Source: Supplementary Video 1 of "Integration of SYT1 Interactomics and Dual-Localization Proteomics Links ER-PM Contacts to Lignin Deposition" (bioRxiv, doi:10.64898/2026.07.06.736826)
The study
The authors look for proteins associated with Arabidopsis SYT1, a protein anchored in the endoplasmic reticulum (ER) that tethers it to the plasma membrane at ER-plasma membrane contact sites. They use proteomics, then image selected candidates in living plant cells.

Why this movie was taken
MSBP2, an ER membrane protein known as a scaffold for enzymes that make lignin precursors, is one of the candidates. Leaf epidermal cells of Nicotiana benthamiana transiently co-express MSBP2-GFP (left, green) and SYT1-mCherry (centre, magenta); the right panel is the merge, where overlap looks white. No drug or stress treatment is described. Confocal time-lapse, 30 frames over 54.8 s (about 1.9 s apart if evenly spaced), with the clock printed at lower left. White arrowheads mark positions chosen by the authors. Scale bars 5 µm. The methods say image drift was corrected when required; whether it was here is not stated.

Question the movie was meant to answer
How are MSBP2 and SYT1 distributed relative to each other, and how do their signals behave over about a minute?

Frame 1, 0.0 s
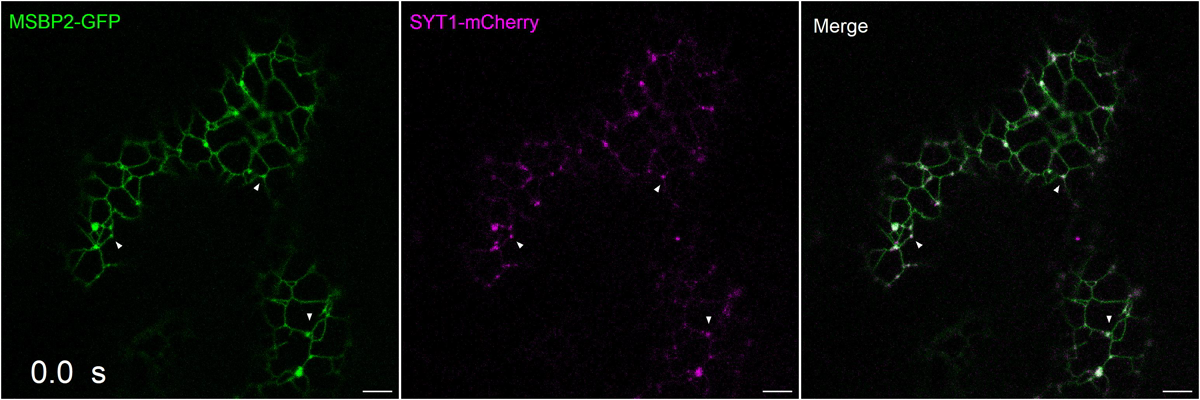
The movie looks at the cortical ER of leaf epidermal cells, a network of membrane tubules in the thin cytoplasm squeezed between the vacuole and the plasma membrane. In plants this network is normally remodelled within seconds, largely by myosin pulling along actin, while a subset of sites stays pinned to the plasma membrane. SYT1 helps make those pins: it is anchored in the ER and its C2 domains bind plasma membrane lipids across the gap. MSBP2, also ER-anchored, holds the P450 enzymes of lignin-precursor synthesis together. Both share one continuous membrane, so the test is whether MSBP2 concentrates where SYT1 does, and whether those places hold still as tubules move.

At the start, MSBP2 runs along the whole polygonal mesh, with brighter spots at many tubule junctions. SYT1 is more restricted, sitting in puncta with only weak signal along tubules. Many puncta, including the arrowed ones, coincide with MSBP2-rich spots, though one isolated SYT1 punctum between the network patches has no obvious MSBP2. The spots are probably contact sites, but thicker membrane at junctions would also brighten both proteins, and overlap at this resolution does not show binding. The network appears in patches probably because the focal plane grazes a curved cell surface. One frame cannot show persistence.

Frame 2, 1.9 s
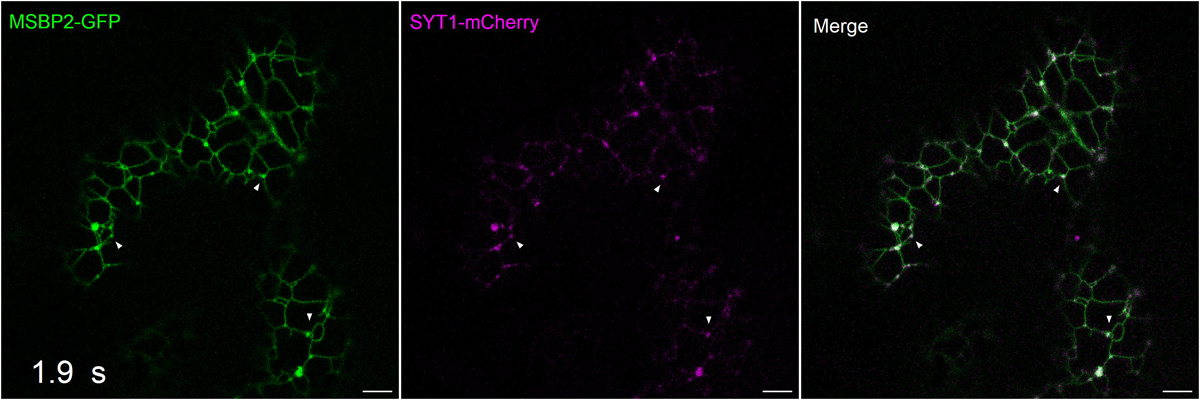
Within two seconds the cortical ER has already remodelled between sites that hold still. In the lower-left part of the upper patch, a curved tubule that closed one polygon is gone, leaving short stubs; the SYT1-bearing spot where it ended stays put. The tubule probably detached and retracted, though it may have slipped out of focus. Through the centre of the upper patch, MSBP2-rich membrane that sat in a short, thick segment has dimmed there and brightened along a long strand running on in the same line, with little SYT1 along it. If this is the same membrane it moved at roughly 4 µm/s, faster than plant ER tubules usually grow (1–1.5 µm/s, PMC5216105). That speed and the blurred outline suggest ER carried along an actin bundle just below the cortex, but actin is not labelled.

The arrowed spots in this patch keep their positions and both proteins, and the isolated SYT1 punctum has not moved either. That fits SYT1 sites anchoring the network while MSBP2 occupies both the fixed spots and the mobile membrane. One interval is too short to call the spots persistent, and any drift correction would leave this local contrast intact.

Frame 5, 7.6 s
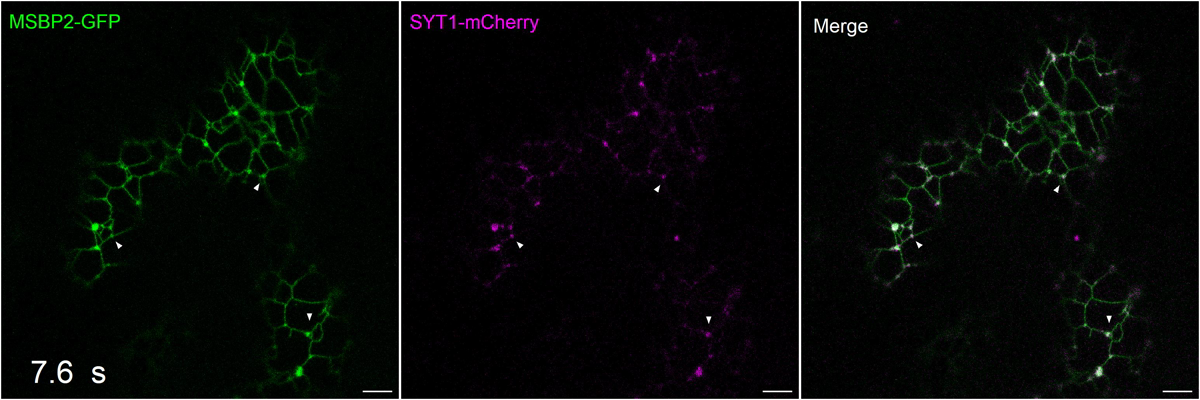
The network keeps rewiring while its SYT1-rich points stay put, now across nearly six seconds. At the left arrowed spot, a thin MSBP2-bearing tubule appears by 3.8 s, projecting into the empty area, and by 7.6 s its free end has swung while its base stays at the spot. This suggests an anchored site can serve as a pivot or starting point for new tubules, though a strand entering the focal plane would look similar, and a stub at the neighbouring bright node at 1.9 s could be the same tubule before it swung onto the spot. Just above, one side of a polygon disappears between 3.8 and 5.7 s. In the lower patch, a small mesh collapses into a single three-way junction by 3.8 s, probably as junctions slid together and fused.

The strand crossing the centre of the upper patch breaks up and thins, so it was a passing flow of ER, as its blurred outline suggested. All three arrowed spots retain both proteins, and the isolated SYT1 punctum persists without clear MSBP2, so SYT1 accumulation does not always bring detectable MSBP2 with it.

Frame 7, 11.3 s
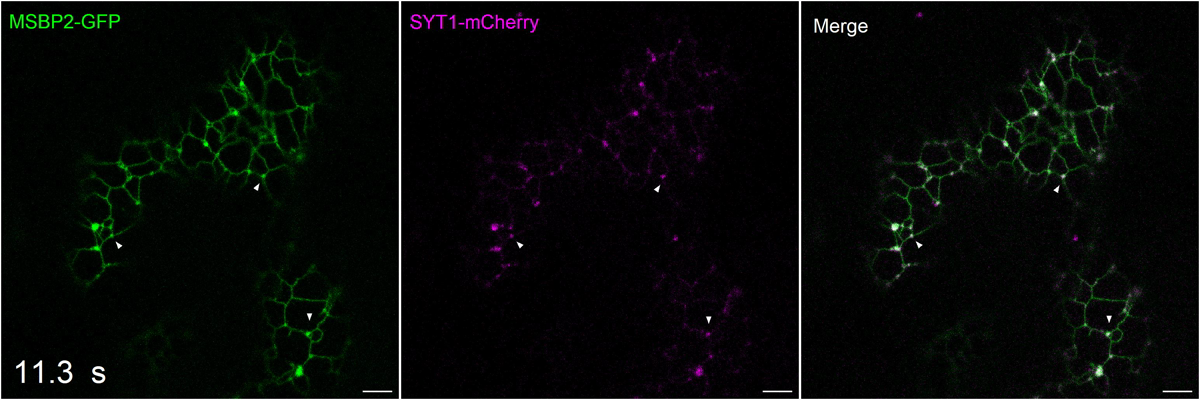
The ER keeps rearranging its tubules while the arrowed SYT1- and MSBP2-bearing spots hold their places, now for just over eleven seconds. Beside the arrowed spot in the lower patch, an elongated mesh that was already closed at the start has shrunk into a small round ring by 9.4 s, its interior falling from about 3.8 to 2 µm², and keeps that shape at 11.3 s. Its far junction slides toward the anchored spot while the single tubule beyond it lengthens, probably as tension zips two tubules into one; no new fusion event is needed. At the left arrowed spot, the projecting tubule swings upward and bends, and a faint arc suggests it may be closing a polygon with the next spot. In the centre of the upper patch, a thick MSBP2-rich strand appears at 9.4 s where the earlier flow began and is thinned and redrawn by 11.3 s, again with low SYT1, so membrane may be using the same track repeatedly.

The isolated SYT1 punctum remains but looks dimmer. Another spot without MSBP2 shows up in the SYT1 channel far outside the network at 11.3 s, near where a fainter one was visible at 3.8–5.7 s, possibly a moving autofluorescent organelle, so such spots need not all be contact sites.

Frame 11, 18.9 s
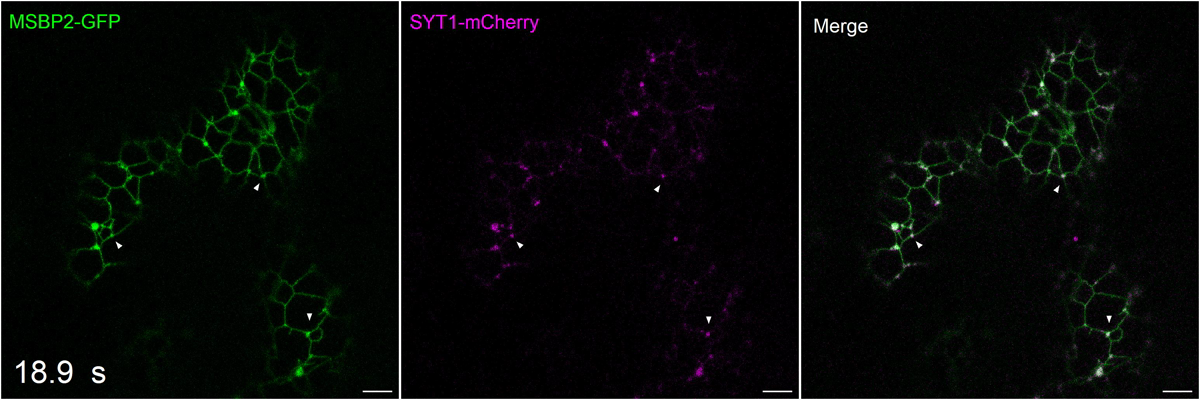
The cortical ER has partly settled around its fixed points, while small tubules still come and go. At the left arrowed spot, the projecting tubule that swung earlier now holds nearly the same angle for over seven seconds. Its far end was probably caught, perhaps through the faint arc toward the next SYT1-bearing spot, though that arc is too dim to prove a closed polygon. A short MSBP2-bearing branch appears above this site at 17.0 s and is gone by 18.9 s, probably a tubule that extended, found no partner and retracted, or briefly crossed the focal plane.

In the lower patch, the small ring beside the arrowed spot stays closed and keeps nearly the same size throughout, so it is a stable mesh on this time scale and not a passing crossing of tubules. Just below it, the tubule between the brightest node and its neighbouring junction looks doubled from 13.2 s, and by 18.9 s strands fan out from it to the side. Two tubules lying together have probably been pulled apart, while the SYT1-bearing nodes at both ends stay put.

The isolated SYT1 punctum persists, so its earlier dimming was probably fluctuation. The spot outside the network has vanished, consistent with a passing organelle.

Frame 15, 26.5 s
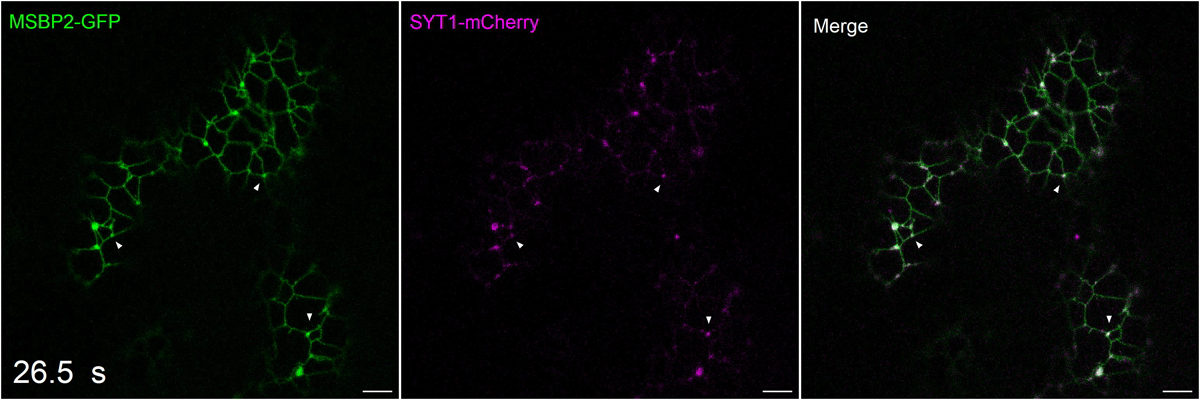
The ER goes on remodelling its small meshes while the SYT1-bearing sites stay in place, now for more than 26 seconds. In the lower patch, the ring beside the arrowed spot is still closed, and by 26.5 s a tubule runs outward from its far side, turning a plain curve into a three-way junction. The new branch probably grew out or was pulled from the ring, though it may have come into focus already attached. Toward the right edge of the upper patch, another small loop changes width and outline from one moment to the next but remains resolved at 26.5 s. Small meshes can therefore last many seconds here, with tension and pulling reshaping them and not always collapsing them.

Above the left arrowed spot, a side branch appears only at 26.5 s and reaches toward the projecting tubule, which has held its angle throughout. The two may be about to fuse and close a new mesh, but one frame cannot separate growth from a strand entering focus.

All three arrowed spots keep both proteins through these changes. SYT1 stays low along most of the changing tubules while MSBP2 traces them clearly, so MSBP2 is not confined to the stable sites. The isolated SYT1 punctum still lacks clear MSBP2; without visible ER beside it, its identity remains uncertain.

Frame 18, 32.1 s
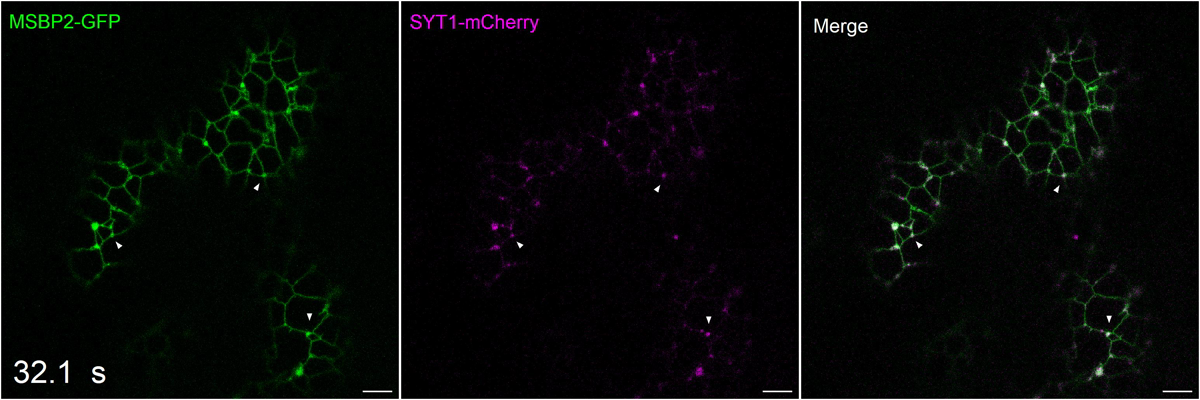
The cortical ER adds a new connection beside one of its fixed SYT1 sites and loses a mesh beside another. The side branch near the left arrowed spot is not a one-frame appearance: by 28.3 s it reaches the projecting tubule, and their ends still converge at 32.1 s after the branch wavers. A new mesh has probably closed, although touching without fusion would look the same. In the lower patch, the ring that had lasted since 9.4 s shrinks sharply between 28.3 and 30.2 s, from about 2 µm² to a sliver, leaving its new branch joined close to the arrowed spot. The branch probably pulled the two sides together; the spot keeps its place and both proteins, so the anchor does not depend on the shape of the tubules around it.

At the upper patch's arrowed spot, one attached tubule bows sideways by 28.3 s and has largely straightened by 30.2 s while its base stays put, so local pulling deforms the membrane without shifting the site.

Toward the right edge, thick MSBP2-rich segments fill the region by 32.1 s. SYT1 rises there too, roughly in proportion and without forming bright puncta, as expected if bulk ER membrane was carried in or piled up; some leak of the strong MSBP2 signal could add to it.

All three arrowed spots keep both proteins, now for 32 seconds.

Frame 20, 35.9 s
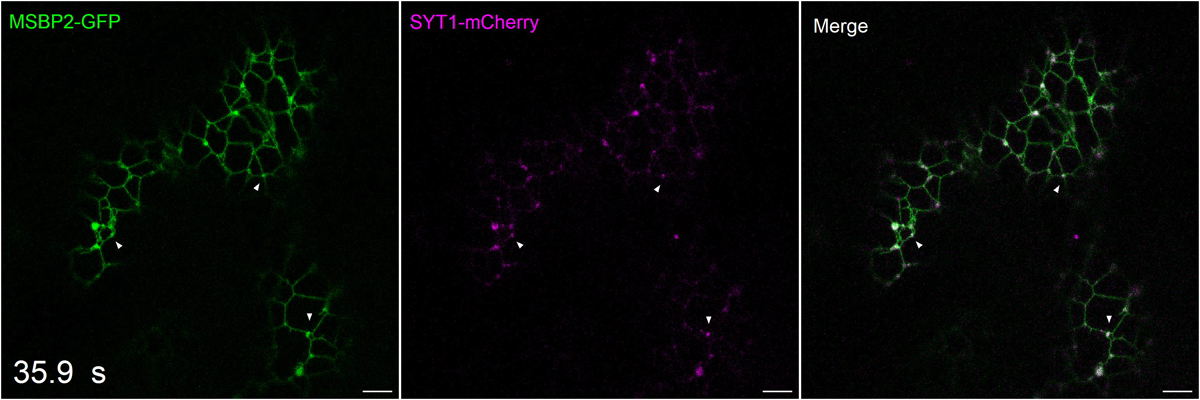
The cortical ER closes a mesh at the left arrowed SYT1 site and then loses it within two seconds. At 34.0 s the projecting tubule and side branch outline a full loop. By 35.9 s the tubule is gone, the branch runs straight to its distant SYT1-bearing spot, and MSBP2-rich membrane is knotted into a thicker column just above the arrowed site. The tubule probably slid along the branch and zipped onto its neighbour, or detached and recoiled; either would shorten membrane under tension and pile it there. Both proteins brighten in the column by about a third, as expected if general ER membrane piled up and SYT1 was not specifically recruited. The arrowed spot keeps both proteins, so the anchor outlasts the tubule I described as caught.

Nearby, a tubule with a forked free end at 34.0 s is replaced by a strand reaching down toward the bright neighbouring SYT1 spot, possibly a new connection.

At the right edge of the upper patch, the thick MSBP2-rich membrane is still there but has been redrawn, from a ladder-like cluster into one bright junction and a thick rod along the adjoining strand. It is probably being pulled along that strand, which fits bulk membrane on the move and not a fixed site.

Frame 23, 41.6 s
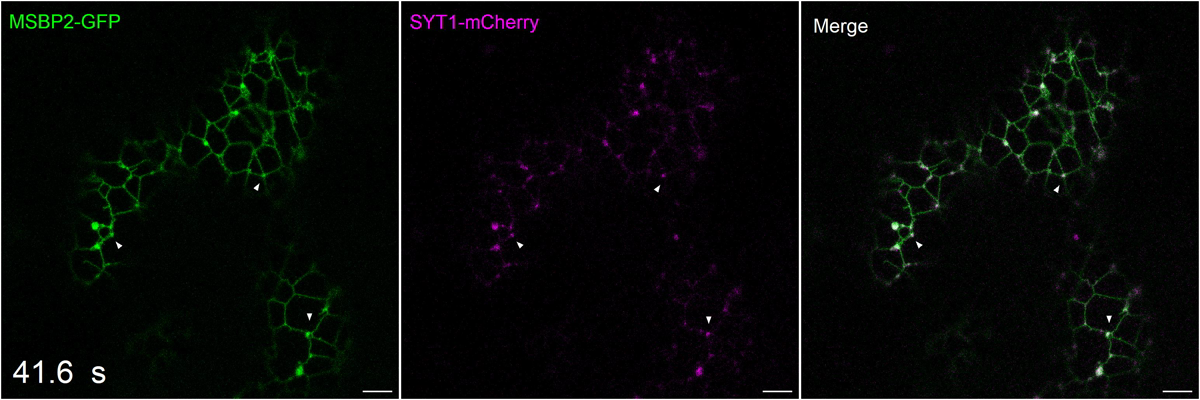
The ER clears the membrane piled up above the left arrowed SYT1 site and rebuilds that stretch as a single tubule. The thick MSBP2-rich column loosens into a thin, kinked strand by 37.8 s. By 39.7 s the small meshes above it have collapsed into one line running from the arrowed spot to the next polygon. This supports the zippering and recoil I suggested: excess membrane probably flowed into the connected network as tension pulled the strand taut. At 41.6 s a small mesh has formed at the strand's upper end, and below the arrowed spot a long tubule now lies across a larger mesh, so local simplification is quickly followed by new branching.

Toward the right edge of the upper patch, the thick membrane thins into a long beaded strand that is straight by 39.7 s and appears as two diverging strands by 41.6 s. They may have unzipped from each other or been pulled apart along actin. SYT1 fades with MSBP2 as the strand thins, keeping about the same low proportion, so this moving membrane behaves like ordinary tubule and not like a contact site.

All three arrowed spots hold position and both proteins, with no clear change in SYT1 at any of them.

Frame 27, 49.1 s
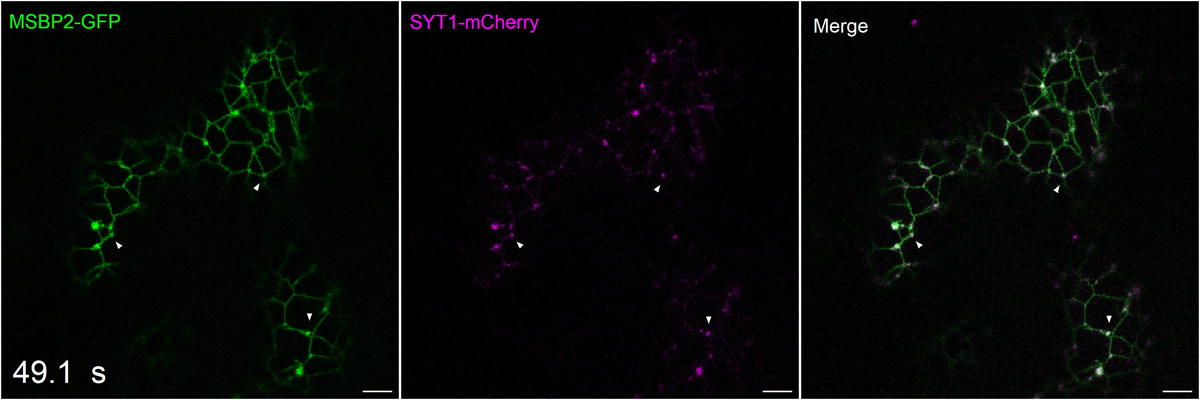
The ER keeps turning closed meshes into open branches and new loops around SYT1 sites that do not move, now for 49 seconds. Toward the right edge of the upper patch, the diverging MSBP2 strands reorganise by 45.4 s into polygons joined by a cross-strand, and by 49.1 s one strand again runs straight to the SYT1-bearing edge junction with a side branch. In the centre of the patch, a thicker column, which looks like two tubules side by side, ends at 49.1 s in a narrow loop. Beside the arrowed spot, the polygon's outer side opens at the same moment, leaving its tubule with an apparent free end. The junction probably detached and the membrane was pulled toward the column, though loss of focus could also explain it.

Below the left arrowed spot, the tubule that lay across a mesh at 41.6 s has pivoted and now branches from that mesh's junction, and the small mesh I noted above the spot has simplified. The strand between them endures.

All three arrowed spots retain both proteins. The isolated SYT1 punctum persists. An MSBP2-free spot shows up again far outside the network, in the same area as the earlier ones, possibly a passing autofluorescent organelle.

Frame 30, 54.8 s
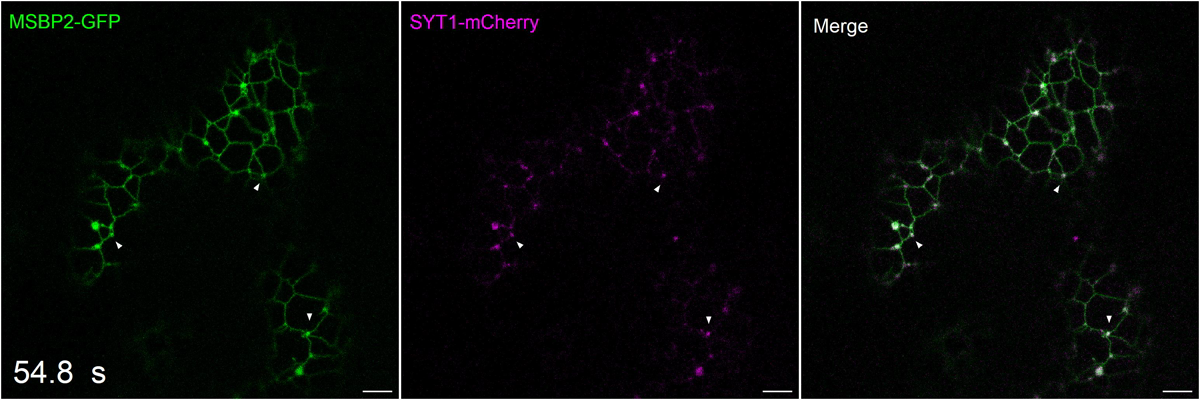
The cortical ER ends the minute still remodelling around SYT1 sites that have not moved. Up the strand from the left arrowed spot, a tubule that looked doubled where it meets a SYT1-bearing junction is single from 51.0 s, probably because two parallel tubules zipped together under tension. Below that spot, the branches at a free junction shift, outline a small loop at 52.9 s and lose it by 54.8 s, while the small triangular mesh joining the arrowed spot to its bright neighbours holds its shape. Beside the upper arrowed spot, the polygon I described as opening is closed again by 51.0 s and rounded by the end, so the tubule either reconnected quickly or had only left focus.

All three arrowed spots keep both proteins for the full 54.8 s, staying within about 0.3 µm of where they began. MSBP2 therefore shares persistent SYT1-rich sites but also fills the mobile network, which fits partial association at contact sites without proving binding. The isolated SYT1 punctum also lasts to the end without clear MSBP2, whereas the distant spot is gone by 51.0 s, as expected of something passing.

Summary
The cortical ER is one continuous membrane network. In plants, actin and myosin are known to remodel it, while SYT1 tethers parts of it to the plasma membrane. Here MSBP2 fills the polygonal tubules and brightens at many junctions, whereas SYT1 is concentrated in puncta. The three arrowed spots, which carry both proteins, stay within about 0.3 µm of their starting positions from 0.0 to 54.8 s while tubules around them change within seconds. A thick MSBP2 strand crosses the centre of the upper patch at 1.9 s and is breaking up by 7.6 s. In the lower patch, a mesh closed from the start shrinks to a small ring by 9.4 s, lasts to 28.3 s, and collapses by 30.2 s after sprouting a branch. At the left arrowed spot, a tubule swings, holds its angle, joins a closed loop at 34.0 s and is gone by 35.9 s. Membrane piles up there, then thins into a single strand by 39.7 s. The fixed spots probably act as anchors, and tension and cytoskeletal pulling probably reshape the membrane between them. Neither the plasma membrane nor actin is labelled, and some changes may be tubules leaving focus.

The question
The movie answers the question partly. For distribution and behaviour over a minute it is fairly clear: MSBP2 overlaps SYT1 at many puncta but also occupies the tubules, where SYT1 is weak. The arrowed spots retain both signals throughout (0.0, 11.3, 26.5, 41.6 and 54.8 s). Relative to MSBP2, they show about twice as much SYT1 as the tubules do. Junctions with clear SYT1 puncta are also brighter in MSBP2 than junctions with little SYT1, by roughly 1.7-fold or more, so being a junction does not by itself explain the shared spots. Overlap is therefore partial, and shared spots are stable at this time scale. The movie does not show binding or specific recruitment: more membrane at those sites would brighten any ER marker, both proteins are transiently expressed, and stable spots do not show that individual molecules stay there.

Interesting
First, an isolated SYT1 punctum between the patches persists to 54.8 s without clear MSBP2. It could be a contact site lacking MSBP2, or an unrelated bright body. I am sure it persists, but not what it is. A third ER marker, a plasma membrane label and an untransformed control would help.

Second, the thick mobile strands near the right edge (32.1 to 41.6 s) carry SYT1 in about the same low proportion to MSBP2 as ordinary tubules, rising and falling with it. They look like bulk ER on the move, while the fixed spots hold extra SYT1. Earlier work in the same plant found SYT1 mostly on stable spots and less on motile strands (PMC5100027). Leak of the MSBP2 signal into the SYT1 channel could also give a fixed proportion, so single-label controls are needed. Photobleaching recovery at spots and tubules, using SYT1 with mutated C2 domains, would test whether lipid binding holds SYT1 back.

Third, at the left arrowed spot a loop is lost and membrane piles up between 34.0 and 35.9 s, then clears by 39.7 s while the spot stays put. Tubules may zip together under tension against an anchor. I am confident of the sequence but less so of the mechanism. Faster volumetric imaging, actin depolymerisation and *syt1* mutants, which have fewer three-way junctions (PMC5100027), would test it.

